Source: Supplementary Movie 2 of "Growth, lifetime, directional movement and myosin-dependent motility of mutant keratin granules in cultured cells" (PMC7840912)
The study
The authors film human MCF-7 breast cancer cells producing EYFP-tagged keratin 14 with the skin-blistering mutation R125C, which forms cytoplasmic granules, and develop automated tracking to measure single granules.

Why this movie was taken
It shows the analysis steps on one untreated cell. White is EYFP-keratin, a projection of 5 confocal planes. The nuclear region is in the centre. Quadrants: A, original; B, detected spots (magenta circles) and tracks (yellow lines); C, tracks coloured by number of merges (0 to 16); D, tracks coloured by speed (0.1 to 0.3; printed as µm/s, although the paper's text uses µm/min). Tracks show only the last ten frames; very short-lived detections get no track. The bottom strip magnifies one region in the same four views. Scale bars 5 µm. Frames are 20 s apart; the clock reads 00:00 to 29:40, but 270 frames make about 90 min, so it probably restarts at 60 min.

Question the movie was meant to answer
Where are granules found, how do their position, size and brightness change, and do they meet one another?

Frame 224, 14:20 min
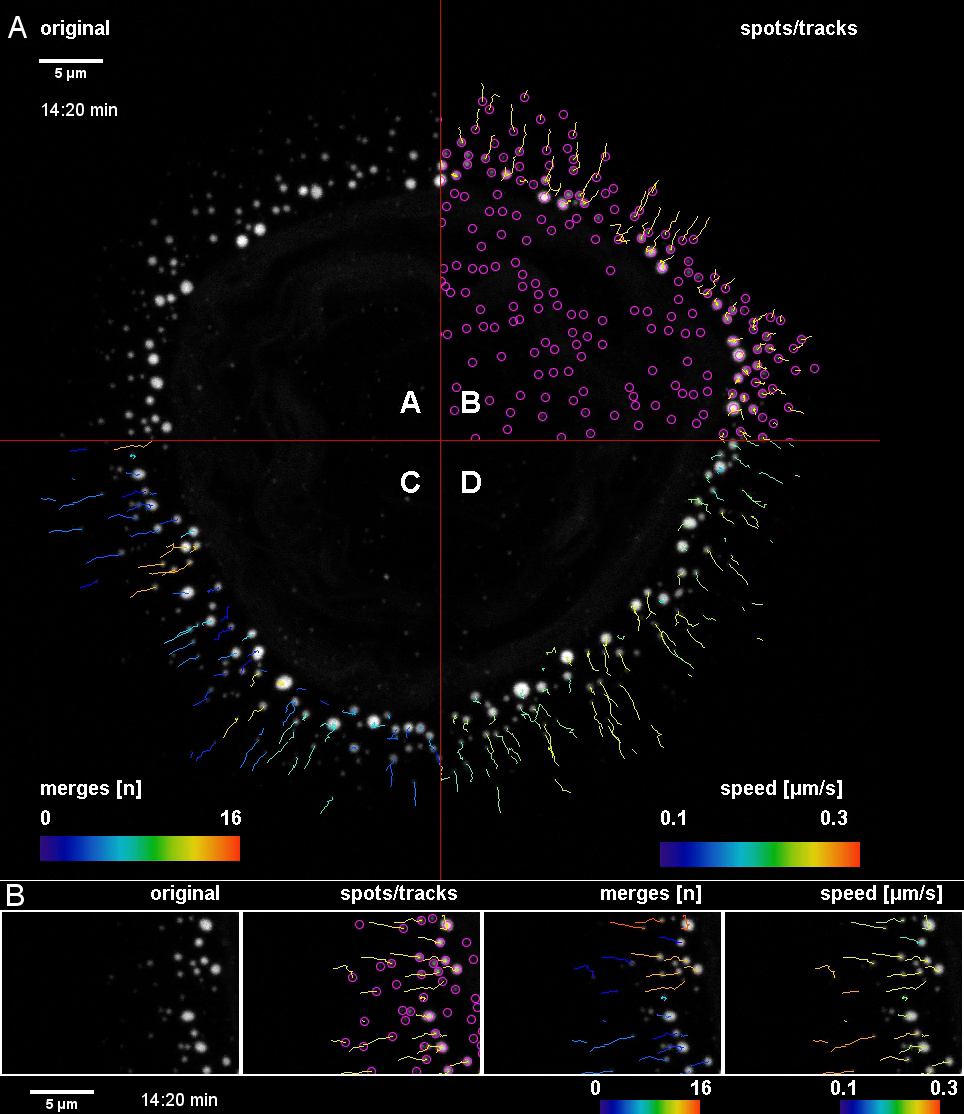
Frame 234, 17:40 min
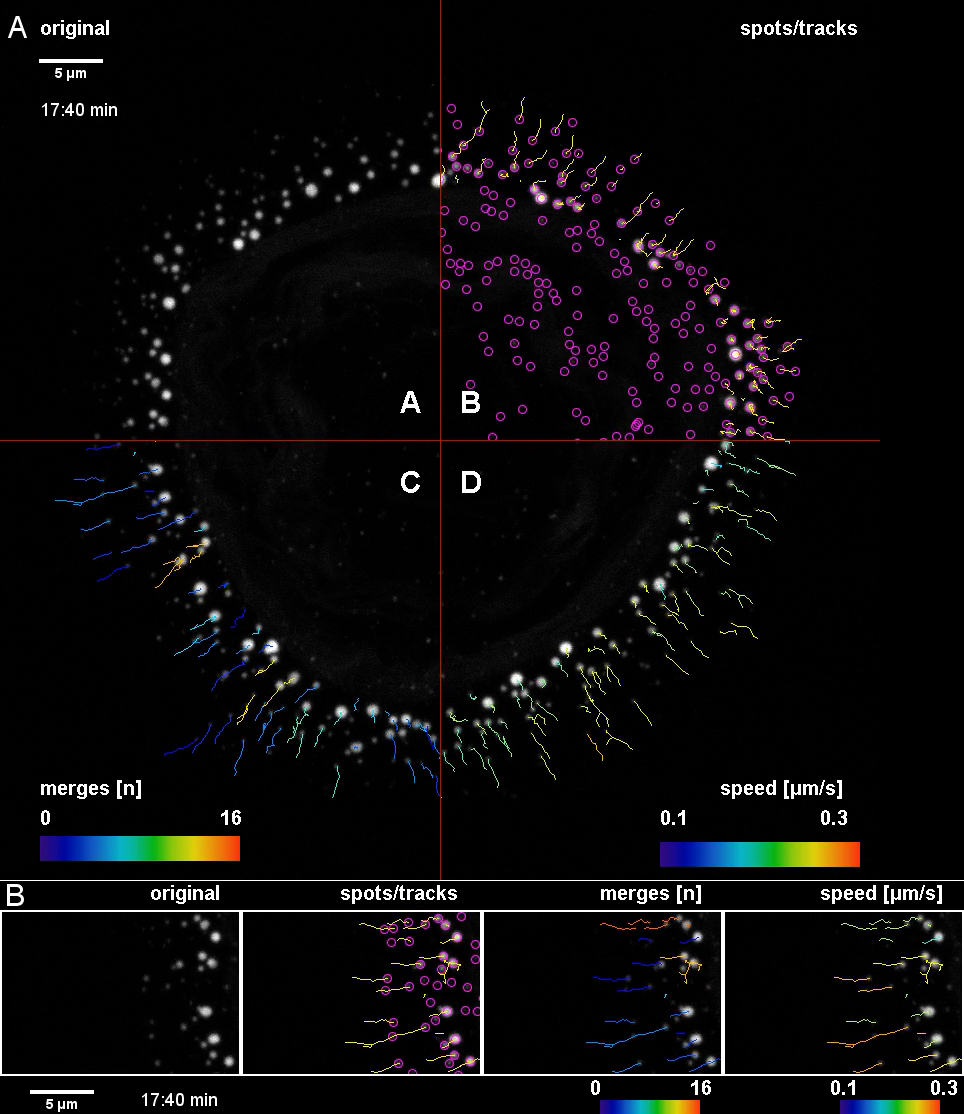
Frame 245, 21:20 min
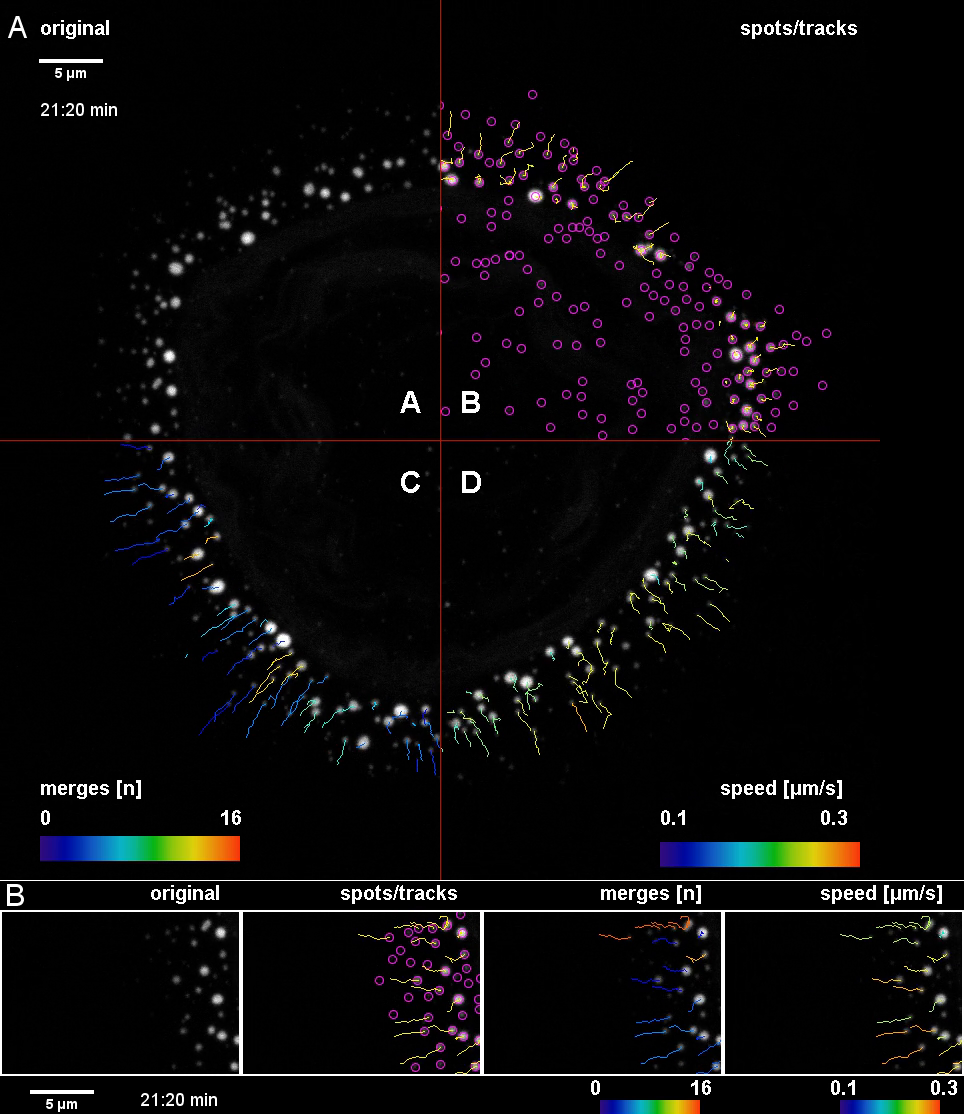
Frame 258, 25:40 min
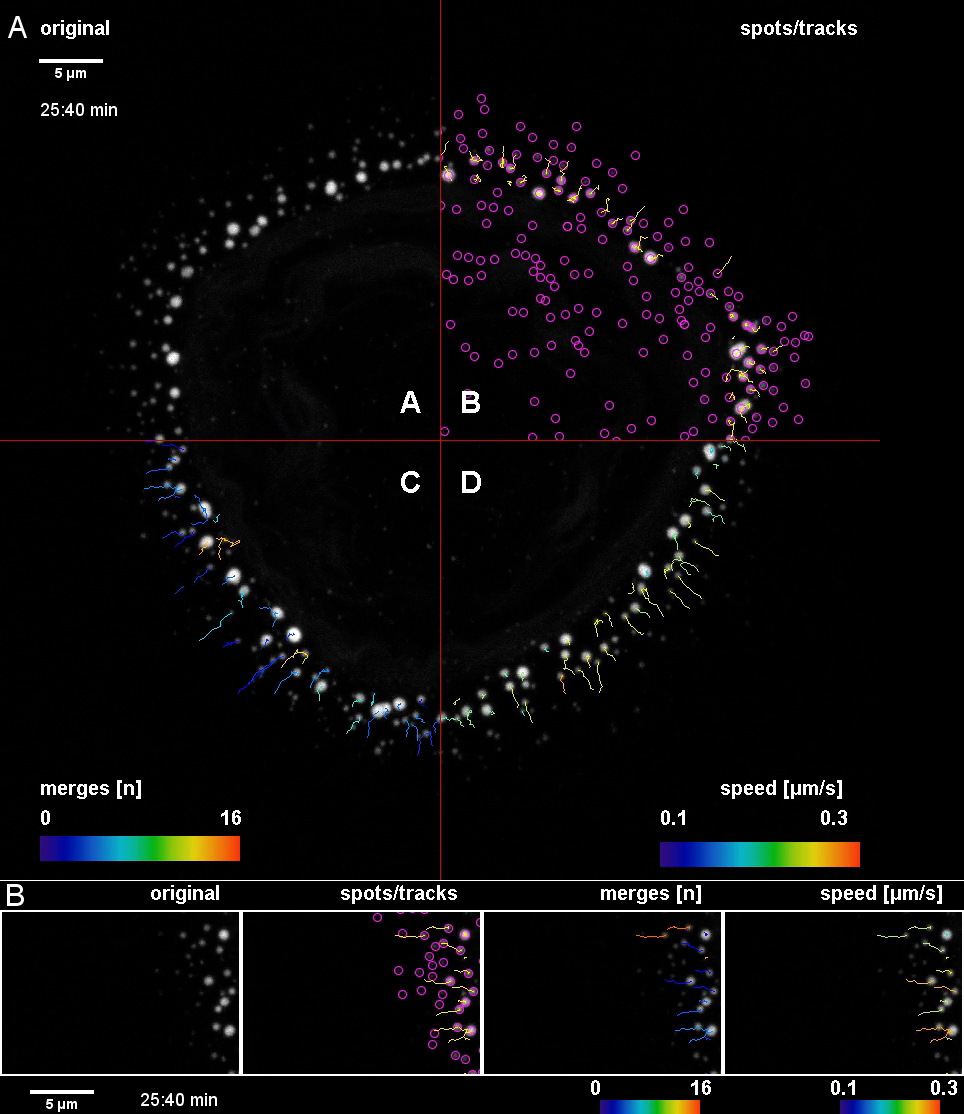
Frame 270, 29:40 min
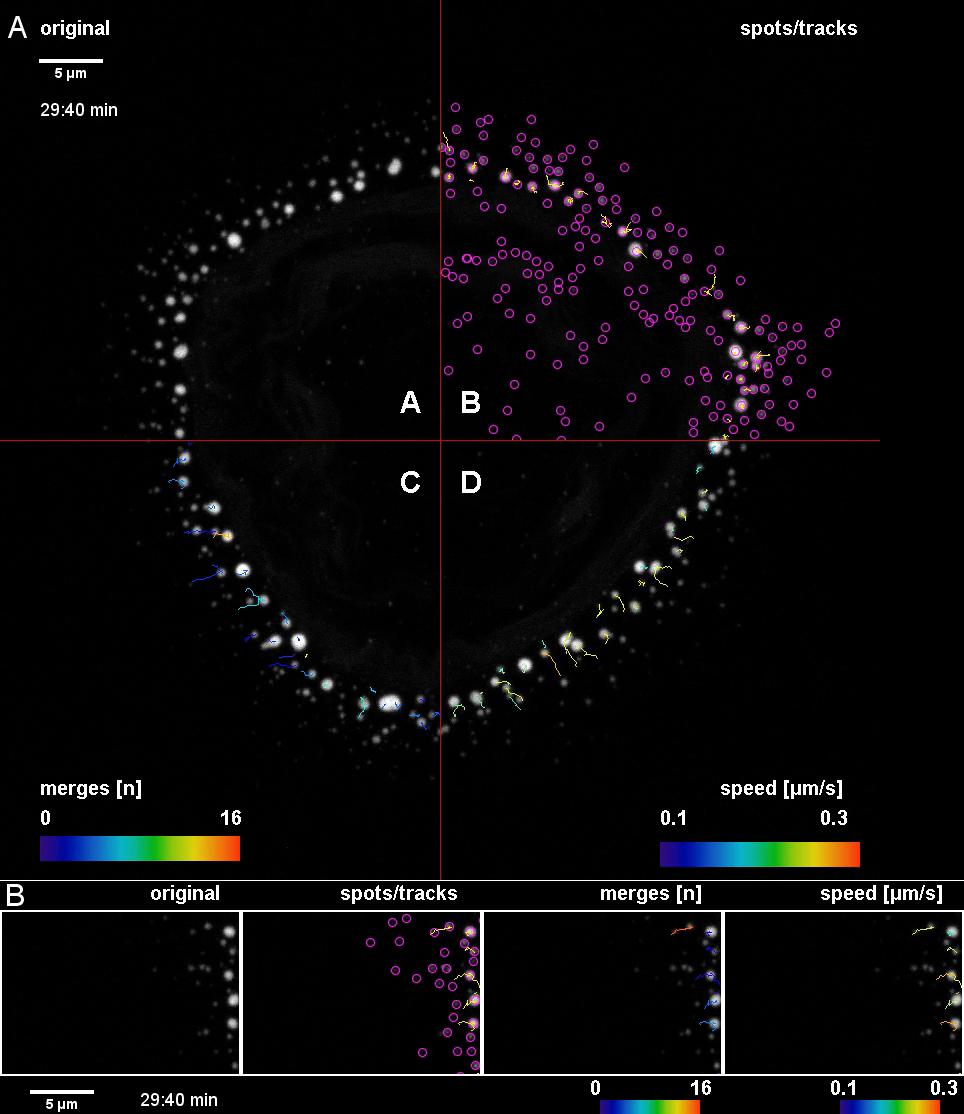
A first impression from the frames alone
Large fused bodies relax more slowly than small ones, as soft droplets would. Seen: small pairs usually round up within 1-2 min. The large body made by successive fusion at the bottom starts about twice as long as wide and is still elongated two minutes after the third granule joins, though shortening steadily. Established: relaxation time of coalescing viscous droplets scales with size, whereas solid aggregates stay non-round. Inference: keratin R125C granules may be viscous or viscoelastic condensates with slow relaxation. Small pairs near the optical limit may only look round, so this one body carries most of the weight.

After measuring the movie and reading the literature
Bigger fused keratin granules round up more slowly
In two of three cells measured, merged granules of mutant keratin took longer to become round the bigger they were, as thick fluid drops would, but the cause is untested and the first reader's own example was slower than this trend predicts.

In 2 of 3 cells measured, merged granules of mutant keratin rounded up more slowly the larger they were. In the third they did not do so significantly (n=32, rho 0.23, p=0.21). What drives the rounding is untested: the deciding experiment, bleaching half a granule, is not in these movies.

The first reader's body is real. After its last large partner joins at frame 264, its aspect ratio falls from 2.02 to 1.42 in two minutes. The waist fills, the body shortens and widens, and intensity is steady through joining before falling 11% in the last four frames. Overlap in projection would not do this.

One body cannot show a size rule, so I fitted every detected fusion. In Movie 2, 128 of 142 selected events fitted well; the slope of relaxation time on diameter was 1.06 (0.63-1.41), unchanged with radial position held fixed, and 0.98 without the focal events. Movie 1, the same cell, gave 1.20 over 236 events. Movie 7, another cell, gave 2.06 over 58 events, positive before and after myosin inhibition. The trend is not uniform: Movie 2 is flat between 0.9 and 1.3 um.

Blur does not make the trend. Large fusions shrunk to 0.55 size with blur restored kept 91-96% of their relaxation time, well above real small granules, and simulated bodies with one fixed time showed no rise above 0.8 um. Below about 0.7 um, and near the 20 s frame interval, values are unsafe. Movie 9 had no such control.

The first reader's body is poor support for the rule. It took 126 s where 48 s is predicted, while three bodies of 1.2-1.3 um in the same cell took 28-48 s. Ageing, elasticity, the cortex or its nearly simultaneous third partner may hold it; the movie ends too soon.

Slow rounding with size fits viscous or viscoelastic droplets and speaks against rigid aggregates. Exchange of keratin with the soluble pool remains a live rival, and the steeper second cell would suit it.

I viewed all eight figures and read the supplement. The paper counts fusions, calls them rapid, and its Fig. 1A scheme draws a joined pair becoming round. It plots no shape or rounding time. Size-dependent fusion time is known for other condensates (abstracts only); ten searches found no measurement for mutant keratin. I call it a new case of a known kind.

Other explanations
(1) Focal body is two granules overlapping in projection: about 2%; checks speak against it. (2) Optical limit makes the trend: about 7%; checks speak against it, but simulated bodies at high brightness below about 0.7 um are biased to short tau, and 19-25 s is close to the 20 s frame interval, so the smallest bins are unsafe. (3) Reshaping by exchange of keratin with the soluble pool instead of internal flow: about 25%; the paper shows quick growth and disassembly (Fig. 4) and a steeper size law is expected, as in Movie 7 but not Movies 1/2; untested. (4) Ageing or elastic content in inner granules: about 35% for the focal body specifically; age was not measured. (5) Focal body held long by cortex or by the small granule joining almost at once: about 35%; the movie ends at 270, untested. (6) Rigid aggregates: about 3%; rounding in most selected events speaks against it. (4) and (5) concern only the focal outlier and can hold together with the main explanation.

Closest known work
Nearest opened: PMC7840912 (source). Same granules; fusion counted, and a round product drawn in Fig. 1A. Left as new: how long rounding takes and that it rises with size in 2 of 3 cells. Also opened, by keyword only: PMC7177522 (K14 R125P computational model) and PMC8542385 (mutant K14 drug screen); no match for liquid, droplet, phase separation, coalesc or FRAP. Not opened, abstracts only: PMC8514506, fusion time of condensate droplets set by viscosity over tension and changed by shear relaxation: same rule, other droplets; PMC8613291, chromatin slows nucleolar coalescence; PMC10191439, stress granules not described by tension alone; PMC12468283, filaggrin granules as condensates, a different protein. Recalled, not tested: Werner et al. 2004 on subunit exchange in such granules; Brangwynne et al. 2011 on nucleolar coalescence time against size.

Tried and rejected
Rejected: projection overlap for the focal body; optical limit as the source of the trend; the focal body as proof of size scaling, because it is an outlier. Not run or not possible: half-bleach, size-matched test of granule age, shrink control for Movie 9, measurement of Movie 4. Against my reading: Movie 9 not significant; Movie 2 flat from 0.9 to 1.3 um; slopes differ between cells (1.06-1.20 against 2.06) without explanation; sizes span less than threefold; focal intensity falls 11% in its last four frames. Excluded by r2<=0.8 or fit limits: 14 of 142 events (Movie 2), 44 of 280 (Movie 1), 3 of 61 (Movie 7), 16 of 48 (Movie 9), which include bodies that stayed elongated or merely touched (for example Movie 9 frame 43, aspect ratio still 1.82; Movie 1 frame 127, still 2.36). Of detected joinings, 15 of 202 (Movie 2), 244 of 771 (Movie 1), 38 of 121 (Movie 7) and 43 of 189 (Movie 9) separated again within three frames and were not fitted; in the saturated movies these are probably touching halos (inference). Movies 1, 7 and 9 are strongly saturated, so only shape was used. A check stopped with an error after Movie 7; the rest was rerun in a check.

